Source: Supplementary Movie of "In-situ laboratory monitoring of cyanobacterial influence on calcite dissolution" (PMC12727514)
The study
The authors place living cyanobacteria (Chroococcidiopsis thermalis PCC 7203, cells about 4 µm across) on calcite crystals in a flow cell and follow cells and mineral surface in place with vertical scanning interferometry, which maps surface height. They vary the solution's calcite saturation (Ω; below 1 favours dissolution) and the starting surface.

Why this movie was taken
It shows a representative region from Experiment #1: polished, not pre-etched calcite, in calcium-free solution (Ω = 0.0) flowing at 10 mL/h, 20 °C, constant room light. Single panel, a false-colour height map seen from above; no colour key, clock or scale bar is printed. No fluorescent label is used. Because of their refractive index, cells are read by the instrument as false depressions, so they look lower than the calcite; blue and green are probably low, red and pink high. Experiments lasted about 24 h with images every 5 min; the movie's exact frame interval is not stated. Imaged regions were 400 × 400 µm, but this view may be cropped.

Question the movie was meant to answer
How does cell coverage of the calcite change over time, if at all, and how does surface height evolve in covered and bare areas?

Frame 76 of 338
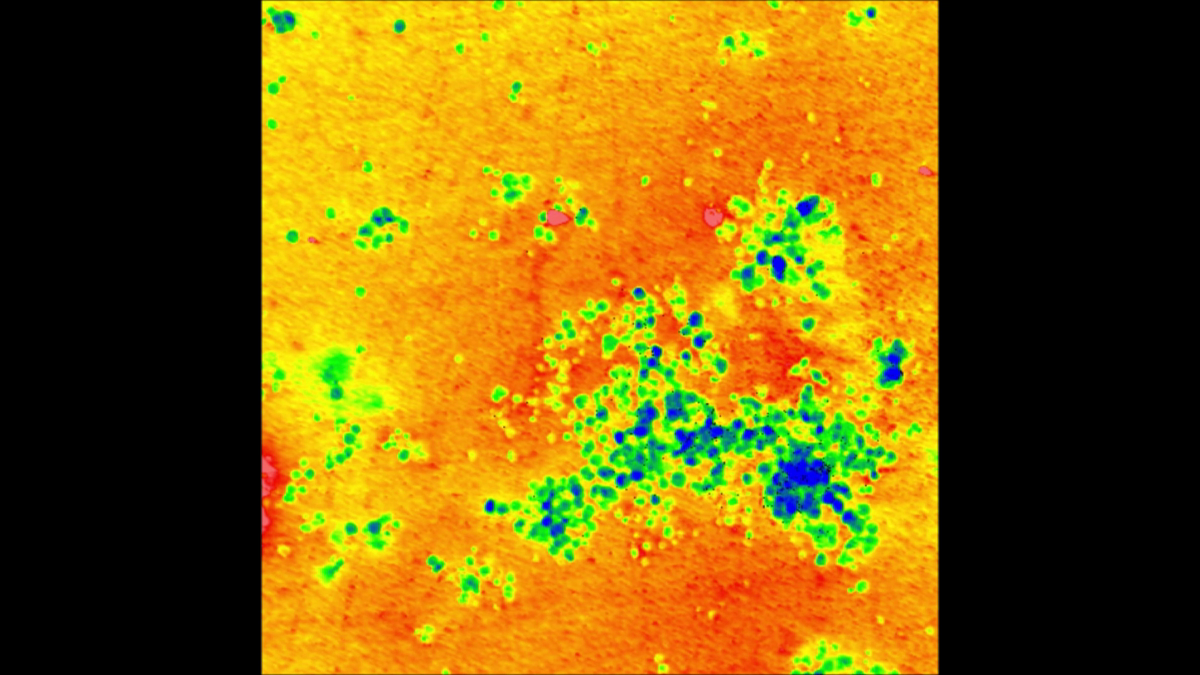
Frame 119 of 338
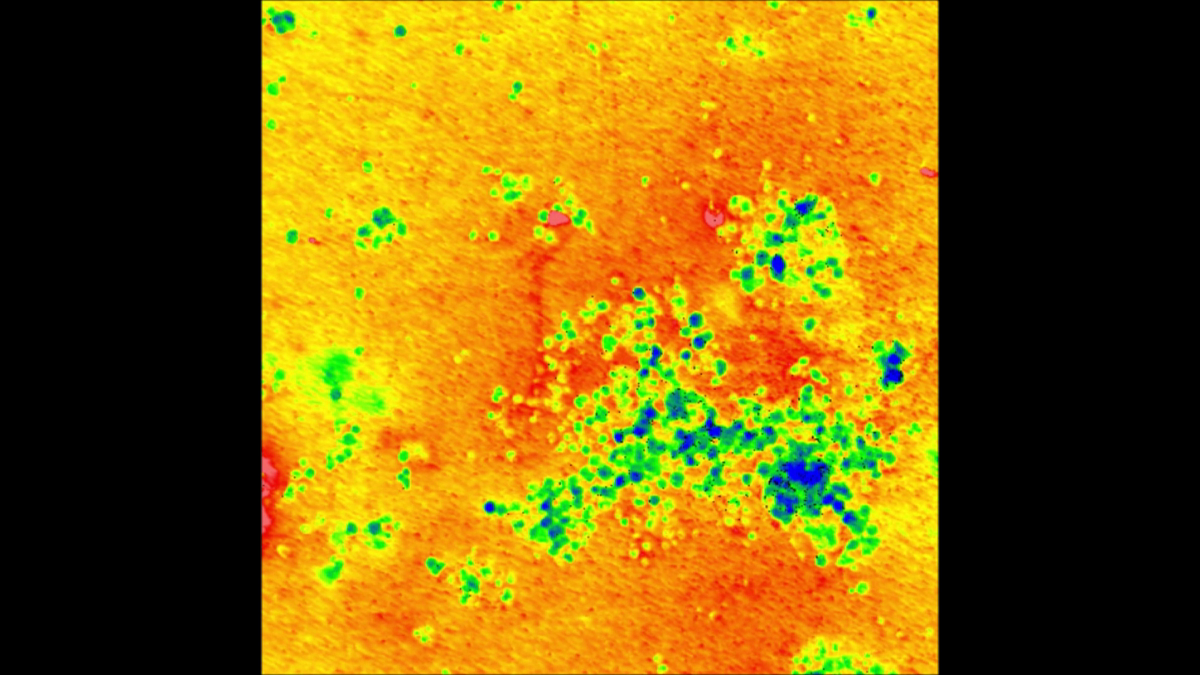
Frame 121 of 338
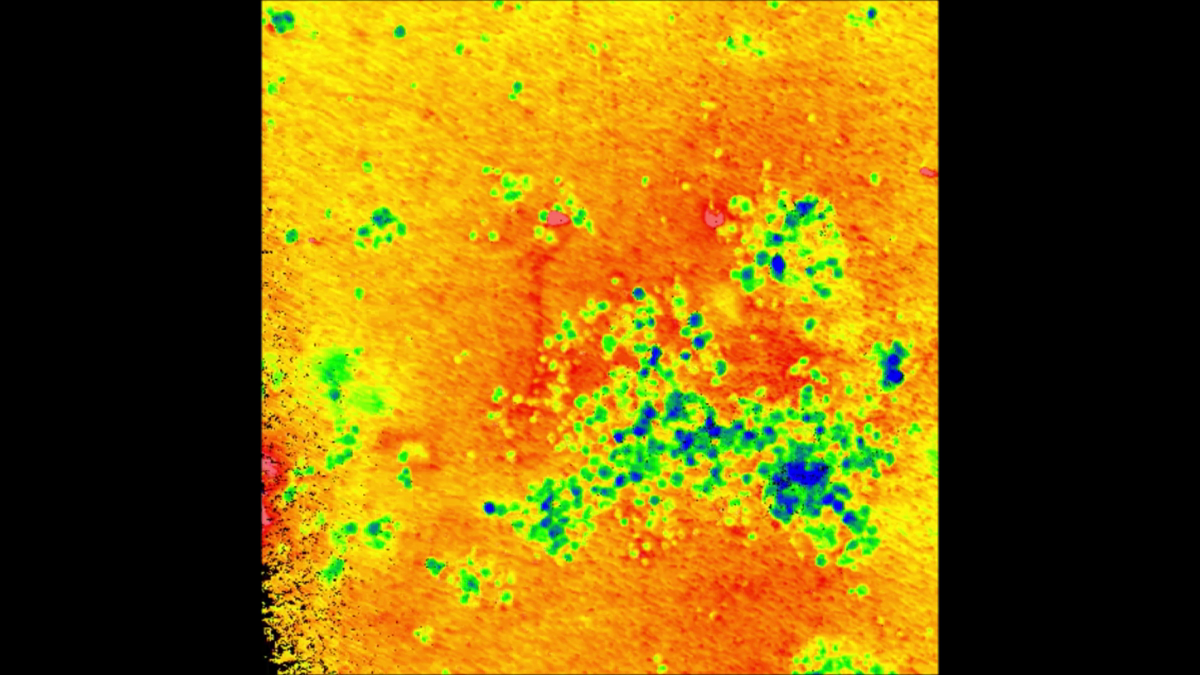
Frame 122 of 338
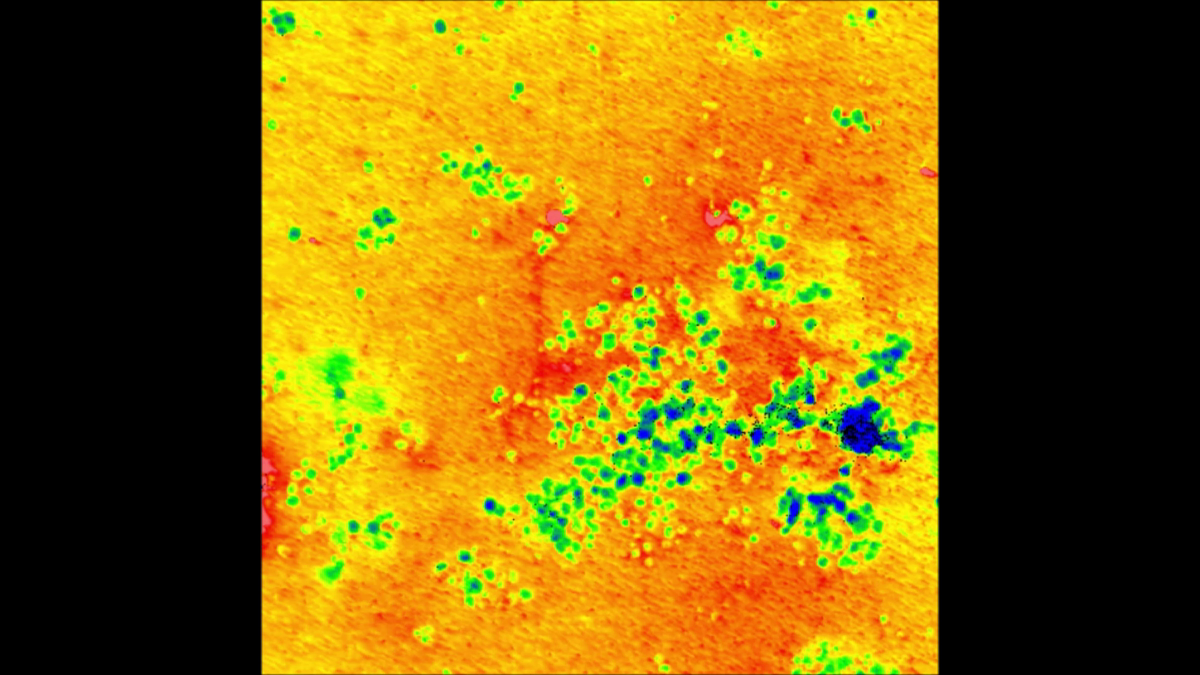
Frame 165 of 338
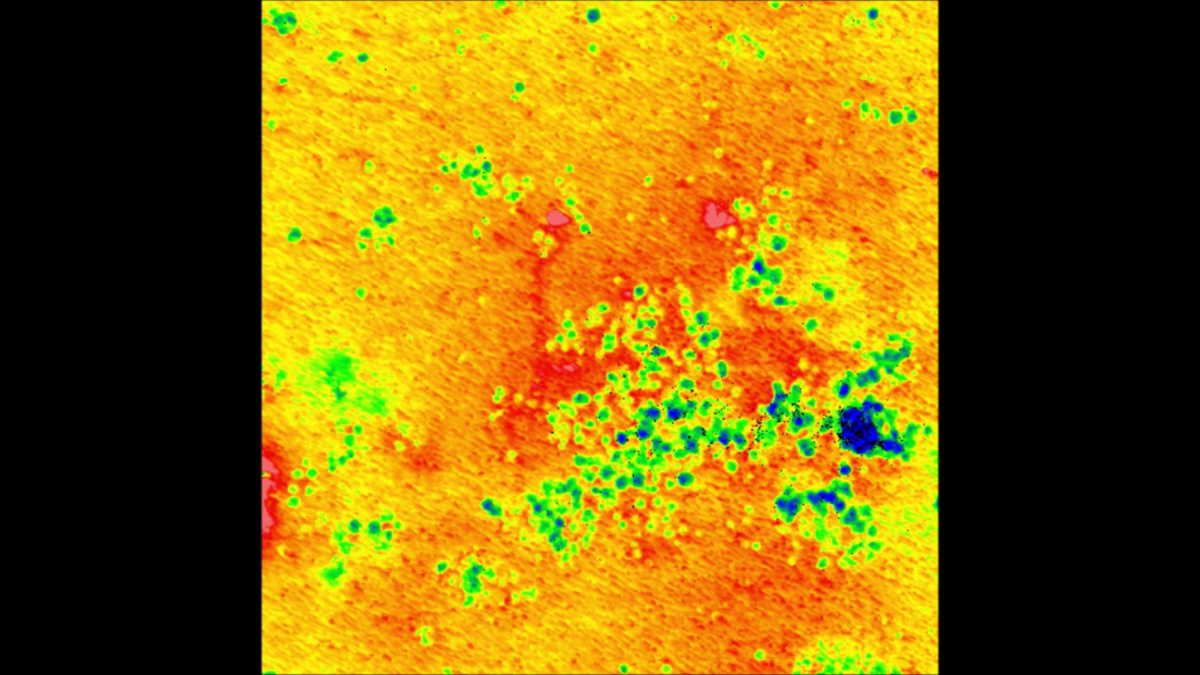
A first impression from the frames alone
A small cell group may have slid off and left a raised footprint. A small cell group covers this spot in the early sheets with no raised reading on it. By about frames 116–119 the group has regrouped just below, and the vacated ground reads higher than nearby bare calcite. The raised spot is still recognisable at frames 145, 165, 241, 250, 270 and 305. The notes recorded the rearrangement but found no cell-scale footprint. If cell residence predicts this relief, it would be local evidence that cells slow dissolution. A resistant mineral spot once hidden under the group, or polymer left behind, would look similar. The exact match between the old cell outline and the raised spot is my reading at sheet scale.

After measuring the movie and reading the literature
Departed cells leave raised footprints on dissolving calcite
Where one small group of cyanobacteria had sat on dissolving calcite, the ground uncovered when they moved reads slightly higher than the bare crystal around it, roughly in the shape of the old group, as the authors' own residence-time analysis would predict.

The observation is real for one cell group, and the effect it illustrates is the source paper's own result. What could not be tested comes first. Cells already covered this spot at frame 1, so its earlier height is unknown. No other movie exists, and the outline test cannot be run here after frame 202.

A small group left of the main aggregate lost ground in three steps, at frames 32-33, 113 and 122. In 3 of 3 plots the vacated calcite then read higher than nearby bare crystal. Sliding the old outline over the surface, contrast peaks 3 to 9.5 pixels from its true place in 8 of 8 testable windows between frames 34 and 202. Within this box, relief rises with time covered, from zero to 0.075 of the colour range. One correction: the flank uncovered at frame 33 is already raised before frame 97.

Other groups support part of this. Among those covered for more than 60 frames and leaving at frame 122, 12 of 14 are raised, 8 beyond their own null. Among those leaving at frame 32, 15 of 21 are raised but only 5 beyond the null, and 6 read low. The close outline match does not generalise: only 5 of 35 other groups peak within 6 pixels. Places occupied only later were not raised beforehand, 4 of 13 positive. A site covered for about 9 frames was not a perfectly clean negative control.

The best explanation, about 78%, is slower calcite loss under attached cells. That is inferred; only height by colour is seen, and the authors' local-pH mechanism is untested here. The colour sense needs a warning: Fig. S2 prints a key in which blue is high, against Methods and Fig. 4. The frame's continuous green-yellow-orange edges do not fit that key, and the late red landmarks match high ground in Fig. 4, so red is taken as high. Polymer residue is disfavoured, since it should read low, and a faint raised patch appears near the expected place on the washed surface, by eye only.

The paper, the only one I opened, correlates residence with final height in this experiment (r = 0.72, Fig. 3) and shows highs beneath removed cells (Fig. 4). What remains new is watching one footprint being uncovered stepwise. Protection that lasts after cells leave is not supported: pooled relief falls slightly after frame 122, and 6 of 21 patches rise.

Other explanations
1. Hidden resistant or pre-existing high ground that cells happened to occupy, about 10%. For: no pre-cell view; second plot slightly high early (+0.007 to +0.014); outline match rare elsewhere. Against: dose within the box, 12 of 14 long-covered groups raised, not-yet-occupied sites flat.
2. Residual polymer, about 6%. Against: cell material reads low in this instrument, so thin residue should too (inference). At the position expected from the two pink landmarks, Fig. 4, taken after SDS washing, shows a faint yellow-orange patch: by eye only, among speckle, so weak.
3. Optical halo, tilt or colour rescaling, including the Fig. S2 sign conflict, about 6%. Against: relief outlasts the cells, current cells masked with a margin, trend removed. Not clean: the triplet site, covered about 9 frames (n = 1), rose from +0.006-0.011 to +0.017, and isolated cells' apparent depth shrinks from -0.137 to -0.099 over frames 36-118 (89 cells), so the colour scale or cell optics drift.

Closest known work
PMC12727514 (opened; the only paper opened): same experiment, same conclusion that residence predicts final relief at Omega = 0.0. Left as new: only that one group's footprint is seen being uncovered in steps and stays for at least 80 frames.
Stigliano et al. (its ref. 31; not found by search, known only through the source): end-point high-elevation regions under C. thermalis on calcite.
Davis et al. (refs. 29-30; not opened, via): Shewanella on calcite, local entrenchment with lower overall dissolution; opposite local sign.
PMC3216930, PMC8245480 (search openings only, not opened): bacterial colonisation or promotion of carbonate dissolution.

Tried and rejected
Random-patch noise estimate failed for lack of ground; replaced by shifted-mask nulls. First patch tally averaged empty patches, redone in a check. General claim that footprints copy outlines: rejected, 5 of 35 other groups peak within 6 px. Growth after departure: rejected. Micrometre conversion: rejected, since the only key for this view, Fig. S2, is inconsistent with the frame; my first report wrongly said the supplement held only captions and that no key existed. Late shift tests (236-304) not runnable.

